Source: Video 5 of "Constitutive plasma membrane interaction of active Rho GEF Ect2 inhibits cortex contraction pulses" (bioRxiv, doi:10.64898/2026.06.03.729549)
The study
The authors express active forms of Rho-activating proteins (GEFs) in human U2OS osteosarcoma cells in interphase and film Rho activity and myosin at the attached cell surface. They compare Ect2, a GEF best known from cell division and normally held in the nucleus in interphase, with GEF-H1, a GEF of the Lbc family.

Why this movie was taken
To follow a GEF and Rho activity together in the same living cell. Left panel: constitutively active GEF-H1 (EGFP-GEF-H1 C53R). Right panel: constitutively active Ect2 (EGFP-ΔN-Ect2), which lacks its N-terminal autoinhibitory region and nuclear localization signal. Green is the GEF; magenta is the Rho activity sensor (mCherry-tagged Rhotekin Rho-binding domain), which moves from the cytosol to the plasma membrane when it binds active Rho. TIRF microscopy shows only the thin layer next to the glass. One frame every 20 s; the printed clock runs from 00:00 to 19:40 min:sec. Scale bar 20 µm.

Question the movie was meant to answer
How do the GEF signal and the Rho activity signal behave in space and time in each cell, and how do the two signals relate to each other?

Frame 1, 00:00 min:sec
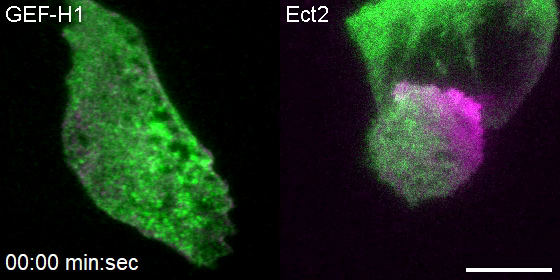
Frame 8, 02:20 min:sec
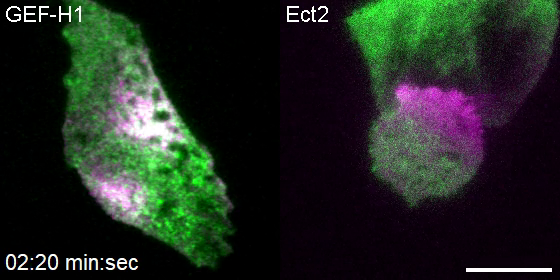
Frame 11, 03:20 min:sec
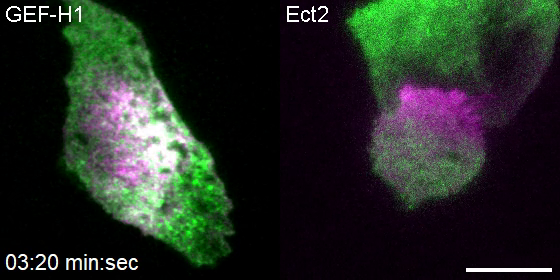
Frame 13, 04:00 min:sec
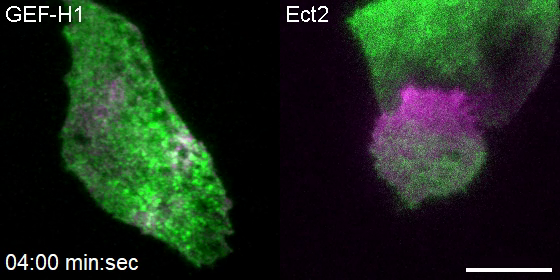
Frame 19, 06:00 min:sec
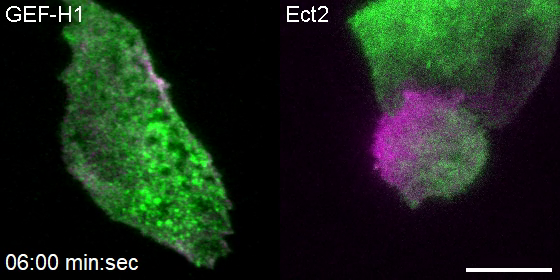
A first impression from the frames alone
A single Rho zone circles the cell in one direction, one lap in about 17 min. Seen: the zone moves from the edge facing the neighbour, along one free flank, across the far side, up the other flank and back by about 17:20. A second lap appears to begin by 19:40. Frame 53 roughly repeats the start, and frame 60 resembles frames 11 to 12. Established: interphase Ect2 is usually nuclear, and a roaming equatorial-like zone is not its known role. Inference: a rotating zone implies local self-maintenance plus slow inhibition trailing behind, which could be loss of Ect2 itself. It behaves like a rotating wave held in a round cell.

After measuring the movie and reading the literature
Active Rho patch circles an Ect2 cell
In a rounded cell carrying always-on Ect2, one patch of active Rho travels once around the attached edge in about 17 minutes without reversing, which the paper itself already describes as a slow circumferential wave.

What could not be tested comes first. No movie perturbs the wave while it runs and none carries a membrane or volume marker, so its mechanism stays open.

The observation holds. In the one Ect2 cell of this movie, the phase of the Rho zone moves the same way in all 59 steps, completes 360 deg at 17.0 min and ends 421 deg from its start; frame 52 repeats the rim pattern of frame 1 with correlation 0.98. Moving the centre leaves this unchanged and shuffling the frames destroys it. The cell does not spin, since its lower tip stays in place. The GEF-H1 cell beside it shows no net rotation. The second lap only begins.

Five more cells in four of five other movies carry a circling Rho or myosin zone, one of them over half a lap. Movie 7 shows none. Periods of 8.8, 13.0, 16.8 and 17.8 min show that 17 min is not a fixed value.

The proposed mechanism is reasonable but only partly supported. Ect2 is low where Rho is high. Its minimum follows the Rho maximum by 1.0 to 3.3 min here and by 0.7 to 2.0 min in Movie 6 after approximate colour unmixing, although the raw colours there gave no consistent lag. This order, in two of two cells, would suit Rho or contraction removing Ect2 and so ending its own activity. It does not show cause, and rocking of the cell body may add to the Ect2 change. An equatorial-like reading is not supported.

The finding is in the source paper: text, Figs. 1D and 3A with arrows, Fig. 3H with traces from this same cell, and Supplementary Fig. 3 with peaks about 18 min apart. The small Ect2 lag can be read off those plots. The nearest other opened paper, PMC9206115, has Ect2-driven Rho waves and spirals in frog oocytes.

What is left is direction. As displayed, three cells turn counter-clockwise and three clockwise, but image flips between movies are unknown. One touching pair within a single image turns in opposite senses. The left zone is weak, a whole-rim measure of it failed, and an EGFP control reached p = 0.02 in the same test. One pair cannot separate independent choice from coupling. Overall: real, repeated and already reported, with low added interest.

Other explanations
1. Drift, stage motion or spinning of the whole cell: rejected; tip fixed, drift small or one-directional. Below 2%.
2. Tilt or TIRF contact geometry: the cell body rocks as myosin circles. Height alone should move both channels the same way, but they are anticorrelated, and spinning-disk imaging also shows the circling zone (Movie 4). As sole cause about 5%; as contributor to the Ect2 amplitude about 50%. No volume marker, so not testable here.
3. A zone triggered each lap by a neighbour: Movies 3 and 6 circle with little or no visible contact. As a requirement about 5%. Contact may shape brightness and speed.
4. Fixed chirality of the cell: as displayed, 3 cells turn counter-clockwise (this one, Movie 4, left cell of Movie 1) and 3 clockwise (right cell of Movie 1, Movies 3 and 6). Camera or rendering flips between movies are unknown, so only the pair inside one Movie 1 image is decisive: 1 pair. About 15%.
5. Mechanical or contact coupling making touching cells counter-rotate like gears: not excluded with one pair.
6. Equatorial-like mitotic zone: not supported; the paper places the wave at adherent regions of unsynchronised interphase cells. About 5%.

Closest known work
Source preprint 10.64898/2026.06.03.729549 (opened): same finding, same cell. Left as new: only lap-time numbers and mixed handedness.
Nearest other paper, PMC9206115 (passages opened): Ect2 without its nuclear signal, alone or with RGA-3/4, makes Rho waves and spirals in frog oocytes. Same idea of Ect2-driven cortical waves; differs in many waves over a large cortex, with no single lap of an adherent rim. Its abstracts-level account already has an inhibitor chasing Rho.
PMC7929972 (passages opened): GTPase models giving mobile spots and spiral waves from self-activation with feedback; theory, no Ect2.
PMC7380942 (passages opened): front-to-rear Rho/Rac waves in migrating cells.
PMC2705188 (passages opened): nocodazole-induced, Ect2-dependent contractions; no Rho zone tracked.
PMC12387757 (keyword passage only): chirality of single epithelial cells, a different phenomenon.
PMC7710677, PMC5177604, PMC10659369: abstract openings only.

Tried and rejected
Drift and cell spinning, centre choice and frame-order null do not explain the motion. Whole-cell rim phase was unreliable for the EGFP, GEF-H1 and left Movie 1 cells because moving edges dominate it; the left cell was remeasured on its free arc. The travelling-wave test gave a marginal false positive in the EGFP cell (p = 0.02) and none in the reduced-dynamics Ect2 cell (p = 0.91, 0.95), and it recovered the main cell as a positive control. An outward edge deviation of about 4 px at the Rho crest is not used: a brighter rim moves a threshold edge outward by itself. Movie 6 lags depend on approximate unmixing and are given as support only.

